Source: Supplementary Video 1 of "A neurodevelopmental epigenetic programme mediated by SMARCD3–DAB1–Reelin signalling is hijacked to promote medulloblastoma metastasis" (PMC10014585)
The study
The authors study medulloblastoma, a childhood tumour of the cerebellum, and ask what part SMARCD3, a subunit of the SWI/SNF chromatin remodelling complex, plays in the behaviour of the tumour cells. They use cell lines, mouse xenografts and patient data.

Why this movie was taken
To watch the cells directly in a culture dish. MED8A cells (human group 3 medulloblastoma line) labelled with GFP (green, marks the cells) were grown to 95% confluency and a scratch was made with a pipette tip. Top panel: SMARCD3 WT control cells. Bottom panel: cells with SMARCD3 knocked out by CRISPR–Cas9. Blue lines are outlines of the scratch-wound borders added by the authors. Confocal time-lapse began 3 h after scratching, one image every 6 min; the printed clock runs from 0 to 492 min (the caption says 498 min). No scale bar is visible in the frames supplied.

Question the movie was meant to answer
How do the cells and the wound borders behave over time, and is there any difference between WT and SMARCD3 KO cells?

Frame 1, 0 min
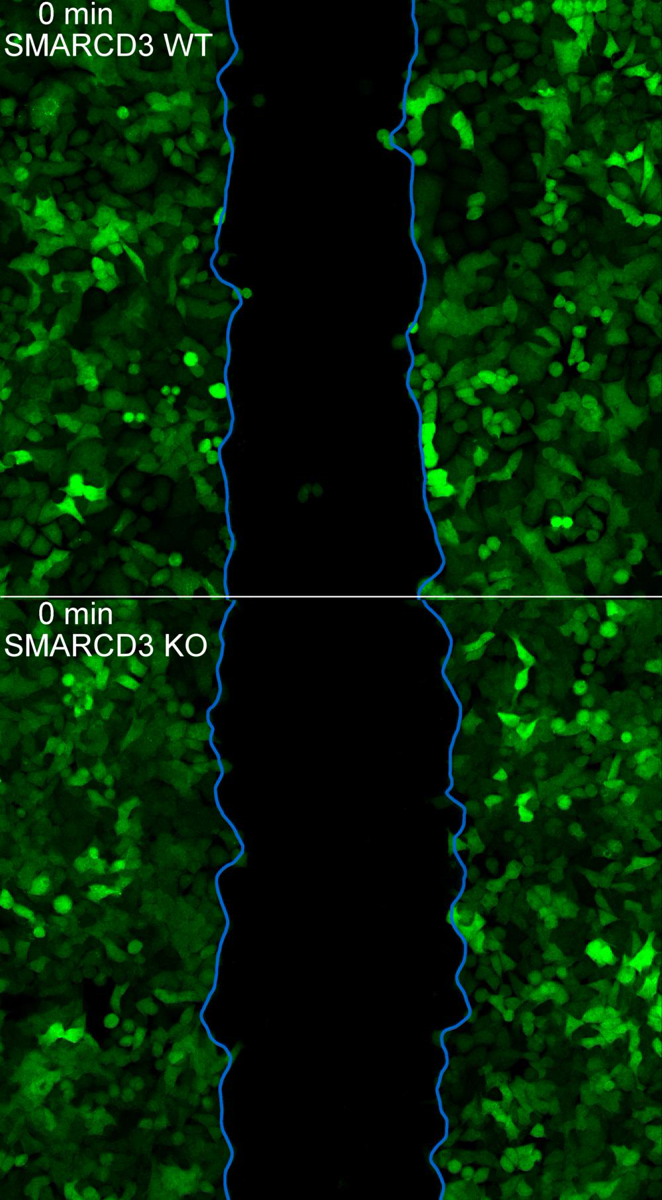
Two sheets of MED8A medulloblastoma cells, one with SMARCD3 and one without, face a strip of dish cleared by the pipette tip. Scratching removes neighbours and opens free surface. In other cultured cells, those at the margin respond by extending actin-driven protrusions, gripping the substrate and pulling forward, while cells behind follow to a degree set by their cell–cell adhesion. SMARCD3 belongs to a chromatin remodeller, so any influence on movement would probably act through the genes that supply this machinery. The experiment asks whether losing it changes how the margins advance; division could also help fill the gap over eight hours.

Three hours after wounding, both gaps are still open and their margins only gently scalloped, with no broad advance of cells past the outlines. Both populations are crowded mixtures of spread, spindle-shaped and rounded cells. Some round pairs in WT could be recent divisions or loosely attached cells, and the few dim, round cells inside its gap are probably scratch survivors or debris rather than migrants. Uneven GFP most likely reflects expression level, not motility. The KO gap starts roughly a fifth wider, so border advance will be a fairer comparison than time to closure.

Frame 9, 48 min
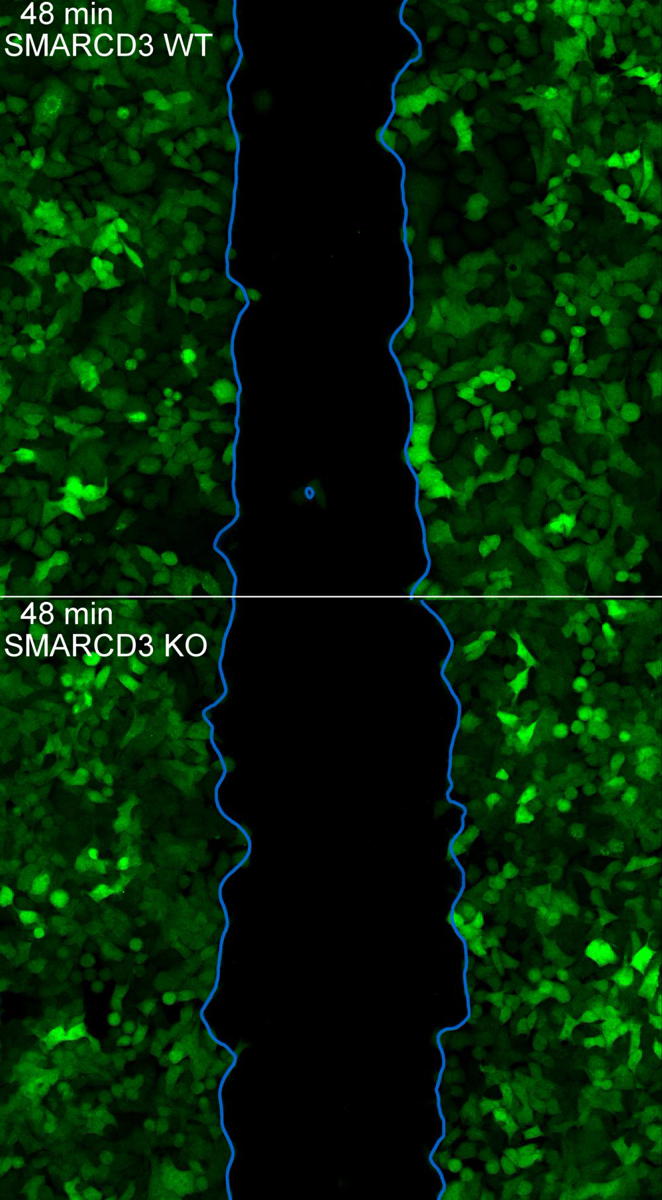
The WT margin cells are beginning to spread into the free space, probably by pushing out thin actin-supported edges and forming new adhesions while their bodies stay in the sheet. Both WT borders have edged inward along nearly their whole length, by about half a rounded-cell width on average, narrowing the gap by roughly a twelfth. The strongly GFP-expressing stack at one margin has broadened toward the gap, and a rounded cell at the opposite margin has flattened and dimmed, as expected when the same GFP spreads through a thinner cell.

The isolated WT pair has also flattened, so these are living, re-attaching cells rather than debris, as I had allowed. The sudden WT border notch is probably dim cells missed by the outline, not retreat.

The KO margins have barely moved, gaining about a tenth of a cell width or less. Yet one KO margin cell holds a slender arm out over the bare dish, and its tip creeps forward by less than half a cell, so losing SMARCD3 has not abolished protrusion. This could be an early motility or spreading deficit, but 48 min is too short to tell it from delay or wound-to-wound variation.

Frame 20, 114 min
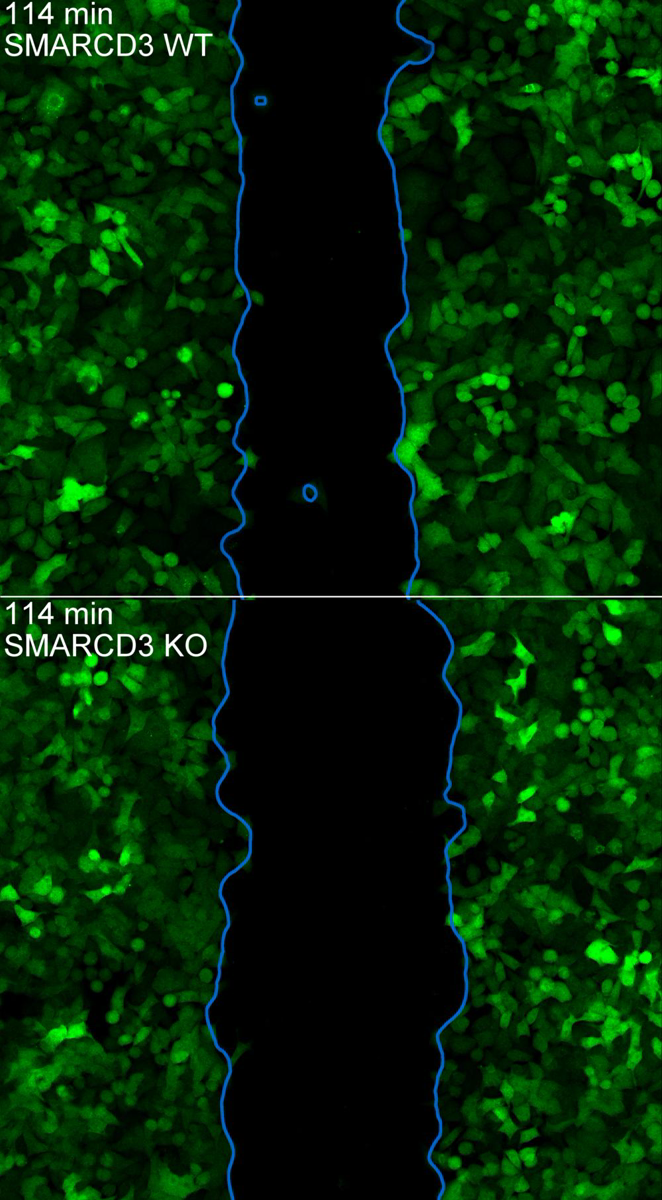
The WT front is still advancing along most of its length, at about half its earlier rate: each border gains roughly a third of a rounded-cell width, over about three-quarters of one border and nearly all of the other. So the margin cells move forward broadly, probably spreading alongside one another, and only a few reach farther. The strongly GFP-expressing stack now points a broad lobe into the free space, and opposite it a small angular cell has pushed past its own border since about 84 min, which suggests local protrusion and adhesion. The stranded pair stays in place, spread but not migrating.

A spread WT border cell rounds up and brightens by 60 min. It looks two-lobed at 102 min and puts out thin processes at 108 min, but is one round body again at 114 min. Rounding suits mitosis, yet no cleavage is visible, so blebbing from stress or loss of attachment is at least as likely. Either way, a rounded cell adds little to advance.

KO margins smooth some indentations and gain about two-fifths as much as WT. These cells can still reshape, and their slender arm stays extended, so the difference so far is one of degree.

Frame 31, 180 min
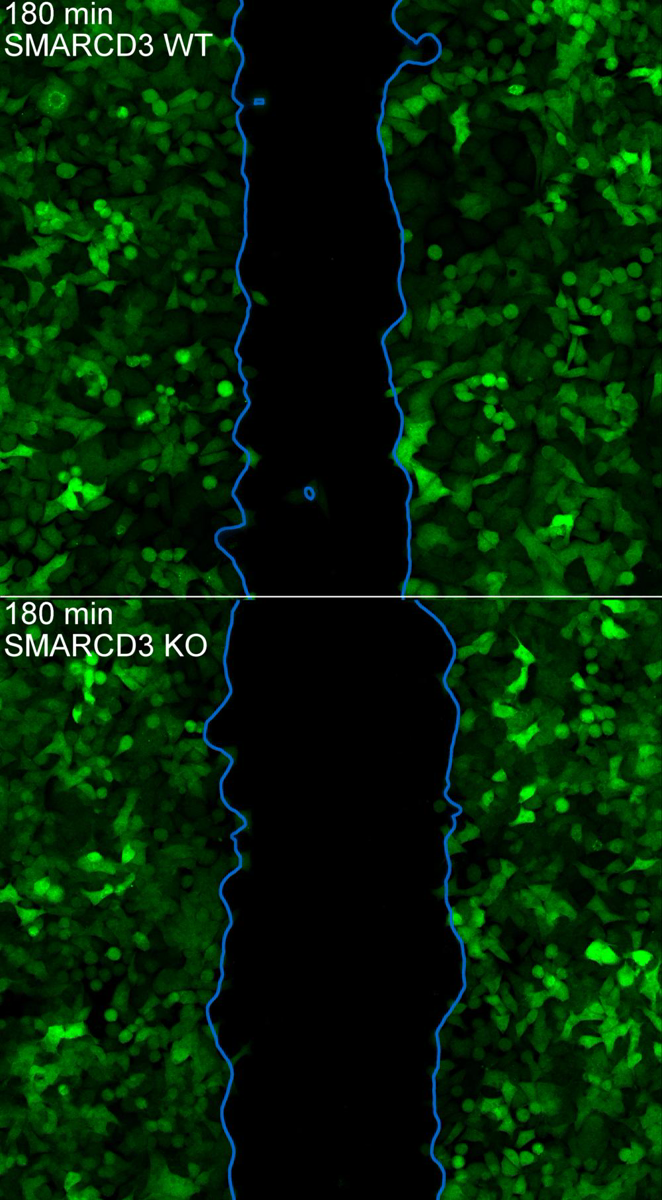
The WT margin is still creeping rather than surging: its gap narrows by only a few percent, mainly where a dim border cell spreads into the free space and at the foot of the opposite margin. The strongly GFP-expressing stack and the small angular cell largely hold their positions, so protrusion is not being followed by much body movement. The stranded pair stays put.

The KO borders show almost no net gain, and one indentation deepens after 138 min. There, a spread KO margin cell contracts into a ragged ball by 144 min, then appears as unequal round bodies with tiny pieces around them, which keep rearranging to 180 min. Blebbing like this suggests a stressed or dying cell that has let go, rather than an even mitotic split, and it lets the border dip without active retreat.

Clear divisions do occur away from the edge. Deep in the KO sheet a round cell becomes two equal daughters at about 132 min, which begin to re-spread by 174 min, and about four cell widths behind the WT margin another splits by 144 min. Division therefore continues in both populations, favouring a movement or spreading difference over a complete proliferation block, though rates are unmeasured.

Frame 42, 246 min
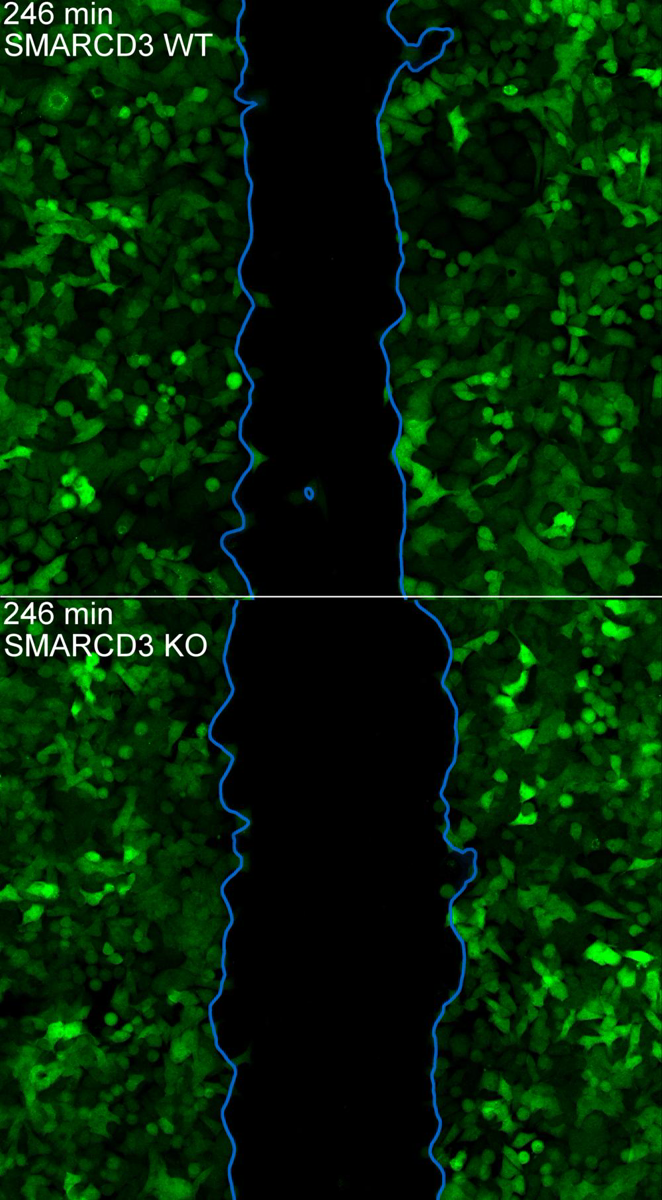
The WT margin continues its slow creep on both sides, each border gaining only about a sixth of a rounded-cell width. Single edge cells still lead. The angular cell that pushed past its border earlier now draws out a pointed process, probably an adhesive protrusion, but its body hardly moves. Farther along the same margin a second small cell, earlier round, also sits just ahead, stretched and angular. Higher up, a dim patch formerly outlined separately is now included in the border, suggesting contact with the sheet, though its faint GFP makes tracing uncertain. The stranded pair does not travel.

A WT cell just behind that margin, round since about 114 min, splits into two equal bodies at 186 min. About 70 min of rounding fits normal mitosis (73 min on average in cultured fibroblasts, PMC9106588), but the daughters stay round and add nothing to the front. Near them, the strongly GFP-expressing cell that rounded at 60 min shifts toward the gap without dividing. More than three hours of rounding suggests weak attachment, stress or arrest.

The KO margins barely advance. One KO edge cell withdraws a pointed process from the free surface and is round by about 240 min. The new KO notch comes and goes, so it is probably dim cells missed by the outline. The WT advantage persists but grows slowly.

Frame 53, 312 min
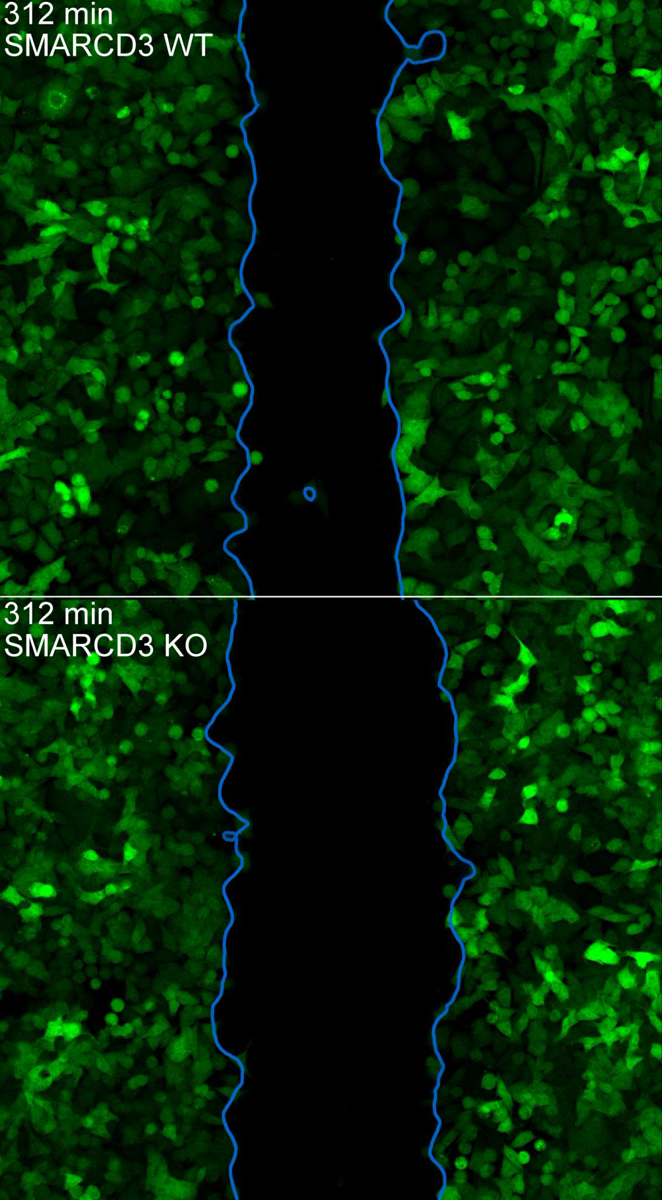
The WT margin nearly stalls: its leading cells hold their ground or let go, and the gap narrows by only about one percent. The cell that had drawn out a pointed process stays angular until about 276 min, is almost round at 282 min, and is still round and single at 312 min. It has released its extended adhesions within about 6–12 min, as a cell entering mitosis would, but no daughters have appeared, so simple detachment remains possible. The second small angular cell still sits just ahead of its border and the stranded pair has not travelled, so a foothold on free substrate is not enough to produce sustained migration.

The bright round cell behind this margin drifts slightly without spreading or splitting. More than four hours of rounding now favours weak attachment or arrest over routine division.

KO margins creep by about as little as WT, their retracted edge cell stays round, and their shifting notches still look like tracing of dim cells. The WT lead is therefore retained from earlier, not growing here.

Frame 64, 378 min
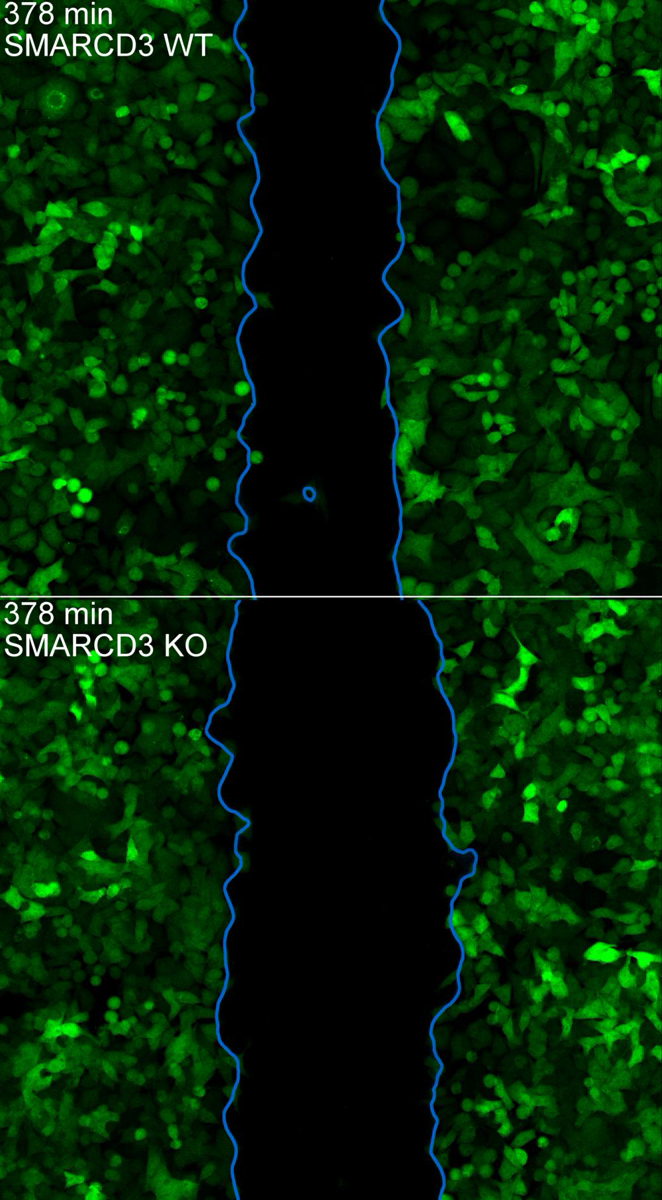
The WT sheet resumes a faint creep at both margins, each gaining only about a tenth of a cell width. Dim border cells fill the hollows between their neighbours, which looks like local spreading evening out the front, because the small angular cell ahead of it and the stranded pair in the gap still do not travel. Higher up, the dim WT cell that had flattened against the border has rounded up beside it, so contact with the sheet did not keep it spread.

The former pointed cell has now been round for about 90 min without producing daughters. That makes routine mitosis less likely than weak attachment or mitotic delay. Its bright round neighbour also persists.

Deeper in the WT sheet, a cluster of strongly GFP-expressing cells draws together by about 336 min, then resolves into separate rounded bodies by 366 min. Some may have divided, but crowding prevents a reliable count, and loosened adhesion would look similar. Cells remain dynamic far from the wound without that activity moving the border.

KO margins show hardly any net advance, and their notch reappears and vanishes between frames. The WT lead grows only marginally.

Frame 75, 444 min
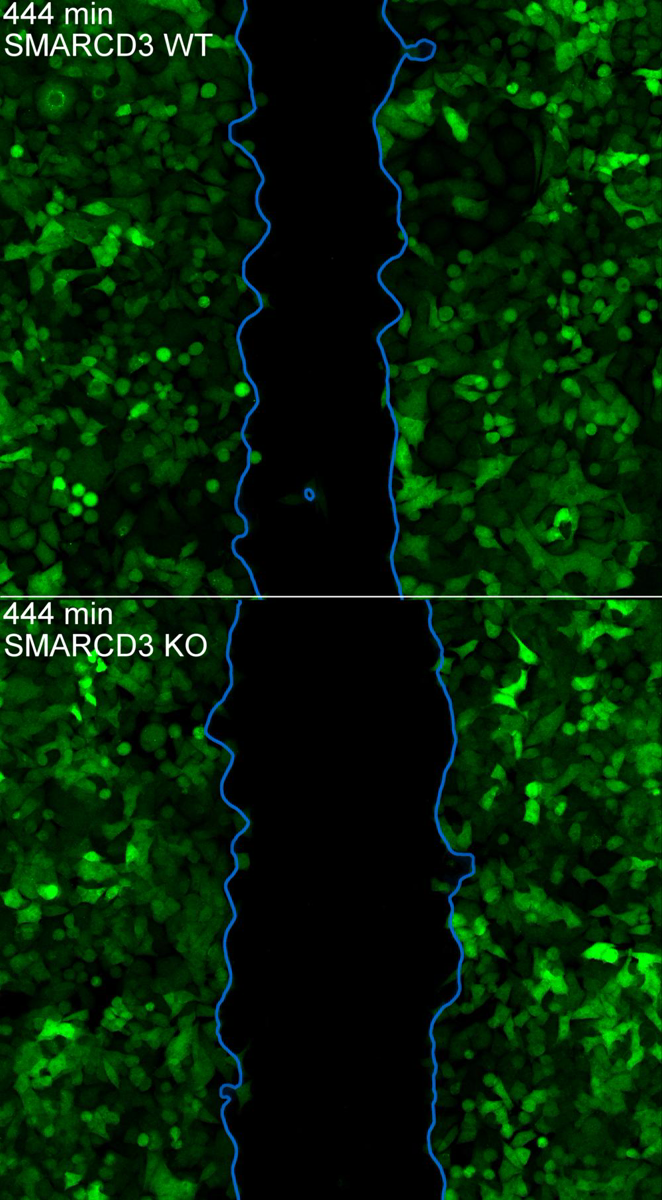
The WT margin is close to a standstill, with only a little local spreading left on either side. Dim cells fill in around the small angular cell, whose lead has shrunk to a sliver because its neighbours catch up while it stays put. The stranded pair keeps thin processes spread on the dish without travelling, so these cells can adhere but rarely turn protrusion into sustained movement.

The former pointed cell is still single and round after more than 150 min. The strongly GFP-expressing cluster deeper in the sheet also remains round over an hour after separating. Daughters usually re-spread sooner, so I now favour weak attachment over recent division there.

The KO borders remain essentially fixed, but one KO cell does move. The edge cell that had been round since about 240 min spreads again from about 384 min, elongates by 414 min and carries its front about one cell width farther into the gap by 426–438 min, before pulling part of it back by 444 min. On the opposite KO border, a small angular cell begins to emerge beyond the outline after about 414 min. So cells lacking SMARCD3 can regain adhesion and crawl singly while their sheet stays put. The WT lead is real but barely growing.

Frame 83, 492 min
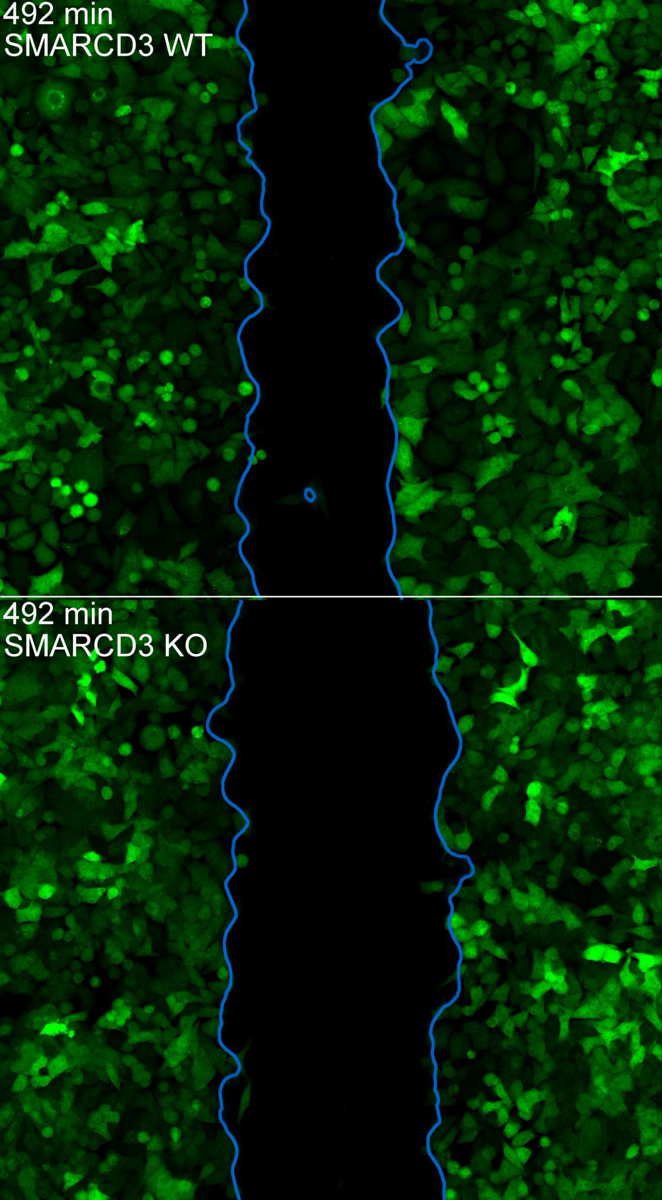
Both sheets finish almost stationary, so the activity left is in single edge cells. In WT, the former pointed cell, round since about 282 min, lengthens at 468 min and becomes two equal round bodies joined by a thin bridge at 474 min. The bodies then part and come back together. Equal bodies with a bridge make a delayed division, after about three hours of rounding, the best reading; fragmentation is less likely, though neither body has spread. The small angular cell, the bright round cell and the stranded pair do not travel.

In KO, the dim edge cell that had partly pulled back reaches out again, so its front ends about two cell widths beyond its border. On the opposite border, the small angular cell comes away from the sheet by 456 min and stretches into a spindle beside it. Cells lacking SMARCD3 can therefore still elongate and crawl onto free surface, and the tracing slightly understates it.

Neither wound closes. Each WT border has advanced about one and a half rounded-cell widths, mostly early, and each KO border about half a width. That is consistent with SMARCD3 supporting movement, probably through gene expression, but one wound each cannot prove it.

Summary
Scratching gives MED8A cells a free edge. Cells there can spread, probably by actin-driven protrusion and new adhesions, and move the border if their bodies and neighbours follow. SMARCD3 could influence this through the genes that supply that machinery, which the movie does not show.

WT margin cells responded early and along most of the front. Their borders made over half of their total advance by 114 min, as rounded cells flattened and the edge moved broadly forward. They then crept on both sides, nearly stalled around 312 min and gained little more by 492 min, mostly by filling hollows between neighbours. Leading cells often held position or rounded up, so protrusion rarely became sustained travel.

KO margins smoothed and reshaped with little net gain. One KO cell held a slender arm out from the start, and late on two KO cells crawled beyond the outlines and away from the sheet. Round cells split into equal daughters in both populations (WT by 144 and at 186 min; KO at about 132 and 234 min), so division continued. The WT gap narrowed by about a quarter and the KO gap by about 6%. Neither closed.

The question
The movie answers this partly. It shows a difference in border advance: by 492 min each WT border has moved about one and a half rounded-cell widths and each KO border about half a width. Comparing 0 with 114 min shows most of the divergence; the frames at 246, 378 and 492 min preserve and slightly widen it. Because the KO gap began about a fifth wider, I compare the distance advanced, which still favours WT.

This is consistent with SMARCD3 supporting spreading or migration. In gastric cancer cells, changing SMARCD3 levels also altered wound-healing migration, with proliferation suppressed by drug (PMC11201906). The movie does not separate spreading from migration, exclude differences in division rate or adhesion, or establish causation from one wound each. The late KO cells show that protrusion and single-cell movement are not abolished, and they make the tracing slightly understate KO advance. Replicates and rescue are needed.

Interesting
1. Protrusion without travel occurs in both populations. A stranded WT pair flattened by 48 min and kept thin processes but never travelled, and the slender KO arm kept its tip almost still after 48 min. Adhesion and protrusion may therefore be insufficient for migration, perhaps because the cells lack polarity or traction. I am confident of the behaviour, not the cause. Tracking sparse WT and KO cells with actin and focal-adhesion reporters would test it.

2. A WT edge cell rounded at about 282 min and became two equal bodies, joined by a thin bridge, only at 468–474 min. That is about three hours, against 186 minus 114, or 72 min, for a neighbour that divided. Another bright WT cell stayed round from 60 to 492 min without dividing. Mitotic delay, stress or light damage could explain this; my confidence in division of the first cell is moderate to high. A histone reporter with a caspase dye would distinguish them, and lower illumination would test for light damage.

3. Deep in the WT sheet, a large cell contains a persistent inner ring, visible from 0 to 492 min, while its outline changes from spread to round. It might be bright cytoplasm around the cell's own nucleus, a vacuole, a cell inside another cell, or an overlying rounded cell. I am confident of the ring, but not of its identity. Optical sectioning with membrane, nuclear and lysosomal labels would tell, and counting such cells in KO would show any link to SMARCD3.

